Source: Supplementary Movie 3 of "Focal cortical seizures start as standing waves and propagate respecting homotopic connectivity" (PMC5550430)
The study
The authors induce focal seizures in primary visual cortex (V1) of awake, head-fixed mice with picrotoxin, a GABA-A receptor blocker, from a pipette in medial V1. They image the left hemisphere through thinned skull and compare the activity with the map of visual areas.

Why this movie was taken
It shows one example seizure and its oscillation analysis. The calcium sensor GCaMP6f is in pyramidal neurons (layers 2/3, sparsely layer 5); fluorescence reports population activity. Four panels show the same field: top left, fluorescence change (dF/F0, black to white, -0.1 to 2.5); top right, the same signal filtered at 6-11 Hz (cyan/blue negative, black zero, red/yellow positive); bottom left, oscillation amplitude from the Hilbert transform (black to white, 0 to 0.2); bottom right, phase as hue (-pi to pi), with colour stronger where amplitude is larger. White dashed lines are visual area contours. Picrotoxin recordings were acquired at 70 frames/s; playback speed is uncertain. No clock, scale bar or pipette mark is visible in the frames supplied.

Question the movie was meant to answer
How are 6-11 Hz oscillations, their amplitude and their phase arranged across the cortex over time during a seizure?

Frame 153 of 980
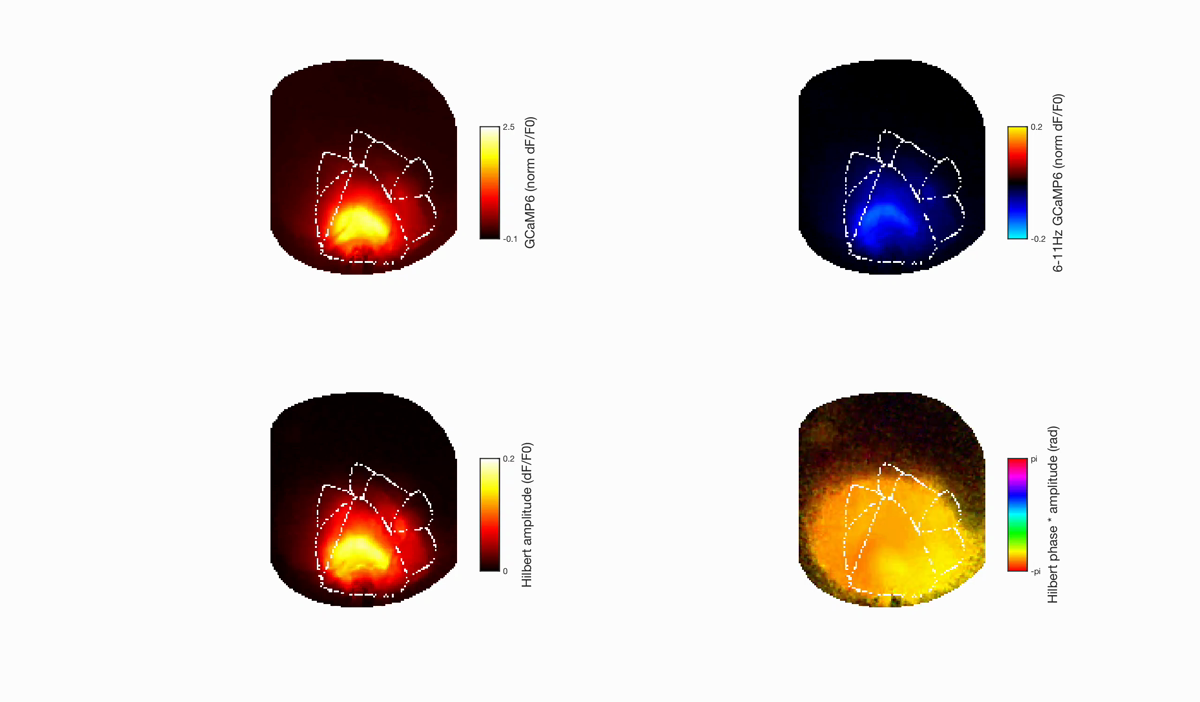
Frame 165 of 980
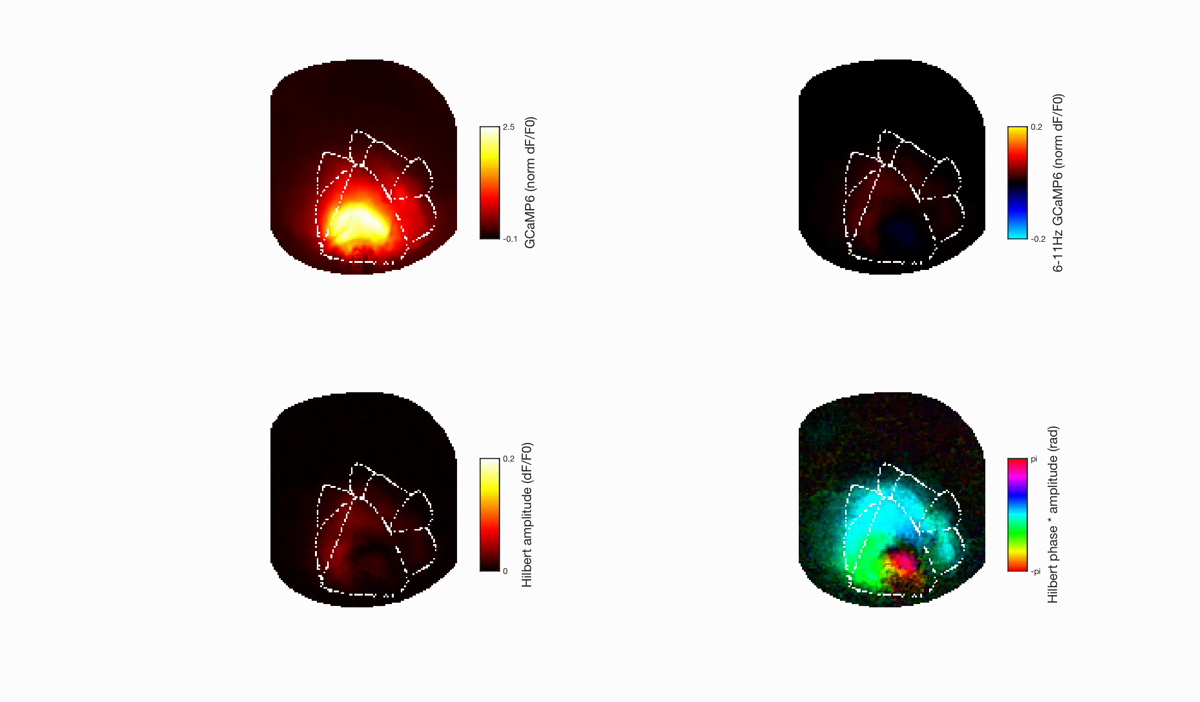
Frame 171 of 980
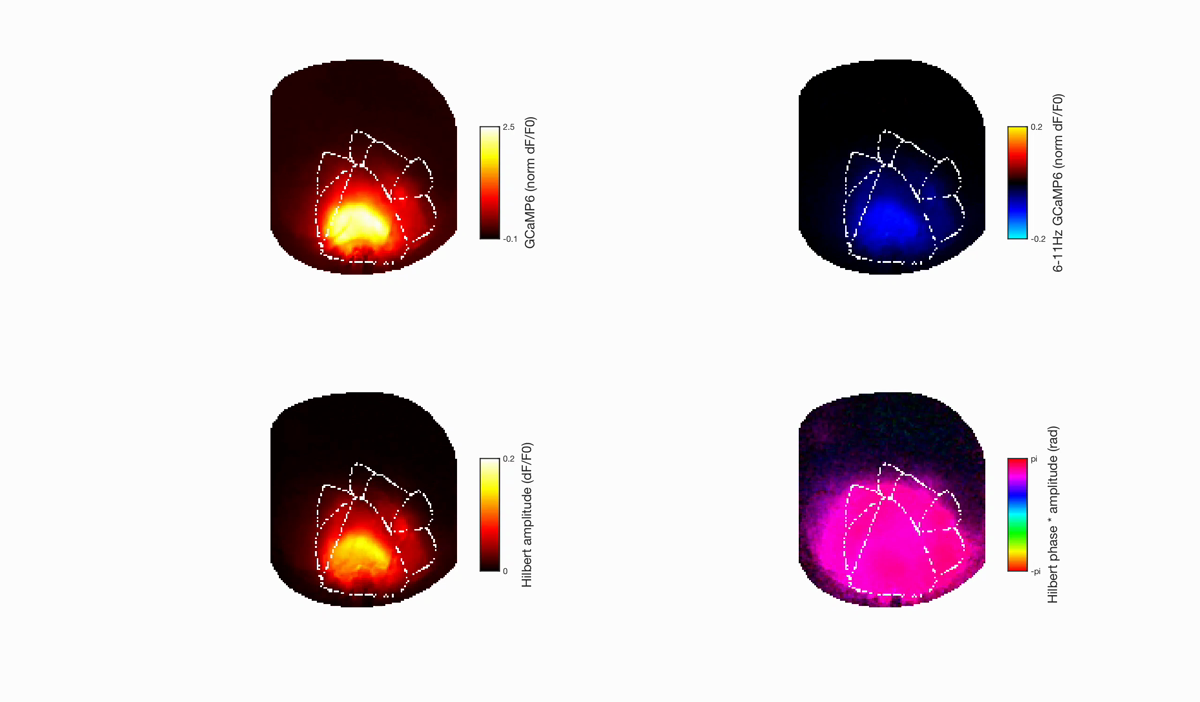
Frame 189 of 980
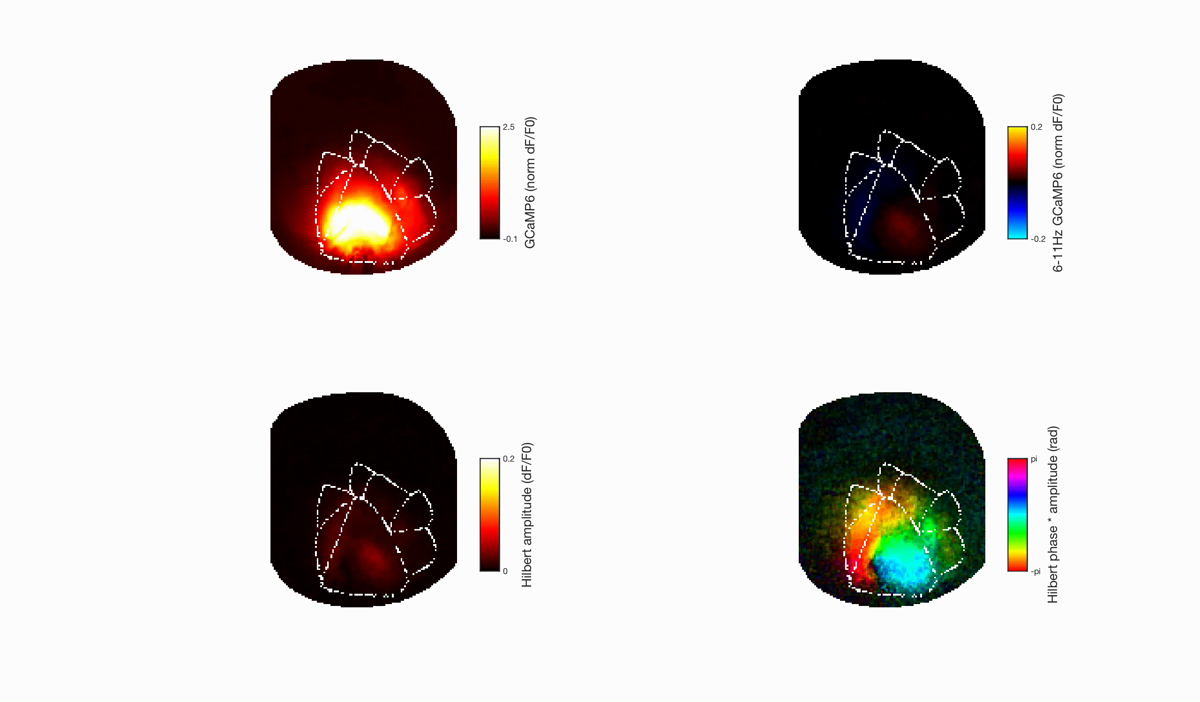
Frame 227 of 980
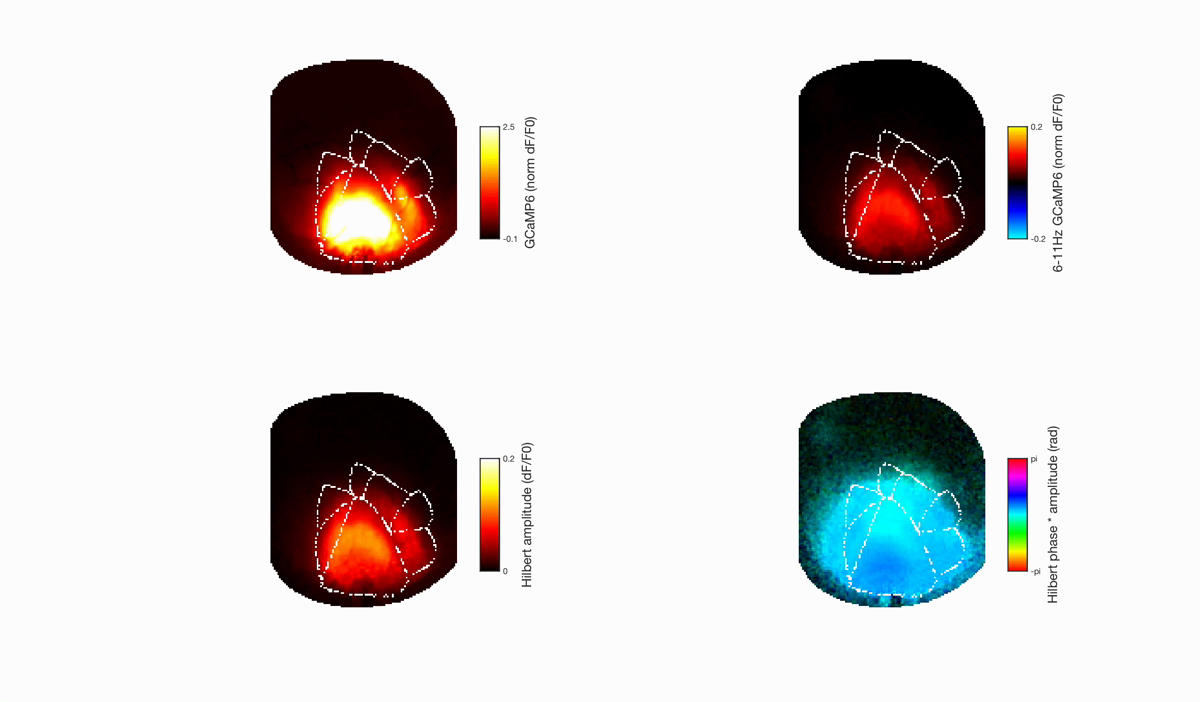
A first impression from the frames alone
Oscillation collapses while population calcium stays high. Seen: around frames 163-169 and 183-221 the 6-11 Hz amplitude falls close to zero although calcium stays high or rises, including in LM and the medial cortex, well below the top of the display. It then re-forms as a faster rhythm near 10 Hz. Inference: firing becomes nearly continuous (tonic) or out of step between two rhythmic regimes (about 8 Hz before, about 10 Hz after). This shows that recruitment and rhythmicity are separable. Filter cancellation or a rhythm too fast for GCaMP6f remain alternatives.

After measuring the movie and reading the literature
Seizure rhythm lapses briefly while calcium stays high
Early in one mouse seizure the 6-11 Hz brain rhythm nearly vanishes for about half a second while the calcium signal stays high, as the seizure moves from an 8 Hz to a 10 Hz rhythm; the paper's own field-potential and calcium traces already show this lapse.

What cannot be tested comes first: no units, no voltage imaging and no unfiltered LFP spectrum of this half second are available, so what the neurons do in the gap is inferred.

Soon after this seizure starts, the cortex discharges at about 8 Hz while calcium builds up. About 1.6 s after onset the 6-11 Hz rhythm all but disappears for half a second, then a regular 10 Hz rhythm takes over and slowly decelerates. In 4 of 4 unclipped regions of this one seizure the gap lasts 0.49-0.51 s, with amplitude down to 9-22% of its neighbours, while dF/F rises in V1 and LM and holds in medial cortex. The rhythm is 8.0-8.5 Hz before, about 10 Hz after, later 8.9 and 7.6 Hz.

Two corrections matter. The dip at frames 163-169 is not a collapse: raw cycles continue, and a twin sits at 143-149, so a phase slip seen through a narrow filter is likely. And 'near zero' applies to the band: raw fluctuation above 4 Hz falls to 35-50%, with about half of the remainder above 11 Hz. A weaker, irregular, partly faster discharge is favoured, but the peak frequency differs between regions, and LM and medial high-band amplitude is no greater than after the gap. The fluctuations remain shared (0.87), perhaps through scattered light. A plain 8-to-10 Hz switch or phase jump cannot make the gap; a 12-20 Hz or flat interval can.

The paper itself goes far towards the test the first reader wanted. Band-passed LFP collapses at the same moment (Fig 6a,c); unfiltered LFP and calcium of probably the same seizure thin out there (Fig 2i,k); Supplementary Fig 8 marks a spiral wave at the start of the gap. The passages I read do not comment on the lapse.

In Movie 2, 7 of 12 seizures in 2 of 3 mice have some lapse, but the high band rises in only 4 of 7, frequency in 5 of 7, one mouse-1 lapse is nearly flat, one mouse-1 seizure has none, and no surrogate control was run. So generality is weak. A tonic stage before bursting is known from seizure models (PMC7089769); here a rhythm precedes the lapse. The event is real, brief, already plotted, and of limited interest.

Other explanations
1. Near-continuous (tonic) or cell-by-cell asynchronous firing, smoothed by GCaMP (first reader): about 18%. For: sustained calcium, halved fluctuation, nearly flat lapse in Movie 2 mouse 1 s1. Against: the residual fluctuation is shared over the field (pixel-to-mean correlation 0.87), though scattered light could cause that. No units; not excluded.
2. Filter effect alone, a rhythm of unchanged strength leaving the band: about 15%. Constant-amplitude 8-to-10 Hz switch: minimum 0.85; pi phase jump: 0.06 s below 0.3; a 12-20 Hz tone does make a 0.36-0.40 s gap, as does a flat interval (0.40 s). Raw modulation also halves, but sensor low-pass could explain some of that. For frames 163-169 a beat or phase slip is the likely reading.
3. Desynchronisation between areas as main cause: about 6%. Circular variance rises (0.015 to 0.21, maximum 0.57), but local amplitude falls too (0.073 to 0.012). Area-pair correlations above 5 Hz fall from 0.88-0.99 to 0.52-0.92, so there is some loss of synchrony.
4. Clipping, splice or bleaching: about 1%; unclipped regions show it, no duplicate frames, LFP agrees.

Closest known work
Nearest opened: PMC5550430 (source): plots the same lapse in LFP and GCaMP (Figs 2i,k, 6a,c, S8) but attends only to the spiral wave. PMC7089769 (Liou et al. 2020 eLife, passages opened): model with an ictal-tonic stage turning into repetitive bursting; same in separating sustained activity from rhythm; differs because here a rhythm precedes the lapse and the lapse lasts 0.5 s. Abstract openings only: PMC4820627, moving edge of the seizing territory as source of travelling discharges; PMC3851829, synchronised core versus asynchronous penumbra, a spatial and not a temporal distinction. Nine searches found no paper on this changeover in widefield calcium; that is a limited search. Left as new: only the description of the already plotted gap, namely its half-second length, its presence in all four regions, the 8-to-10 Hz change and the shift of residual power.

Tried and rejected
Clipping as the cause (unclipped LM, medial and lateral V1 show it). First phase-dispersion measure was inflated by white contour pixels; redone with contours masked. Constant-amplitude frequency switch and phase jump as sole cause (simulated). Identity of the movie with a Movie 2 mouse-1 seizure (r -0.06 to 0.21; not decisive because the regions differ). Cessation of firing (calcium rises or holds). Not run: surrogate control for Movie 2 dips, digitisation of the printed LFP, Movie 1 measurement.

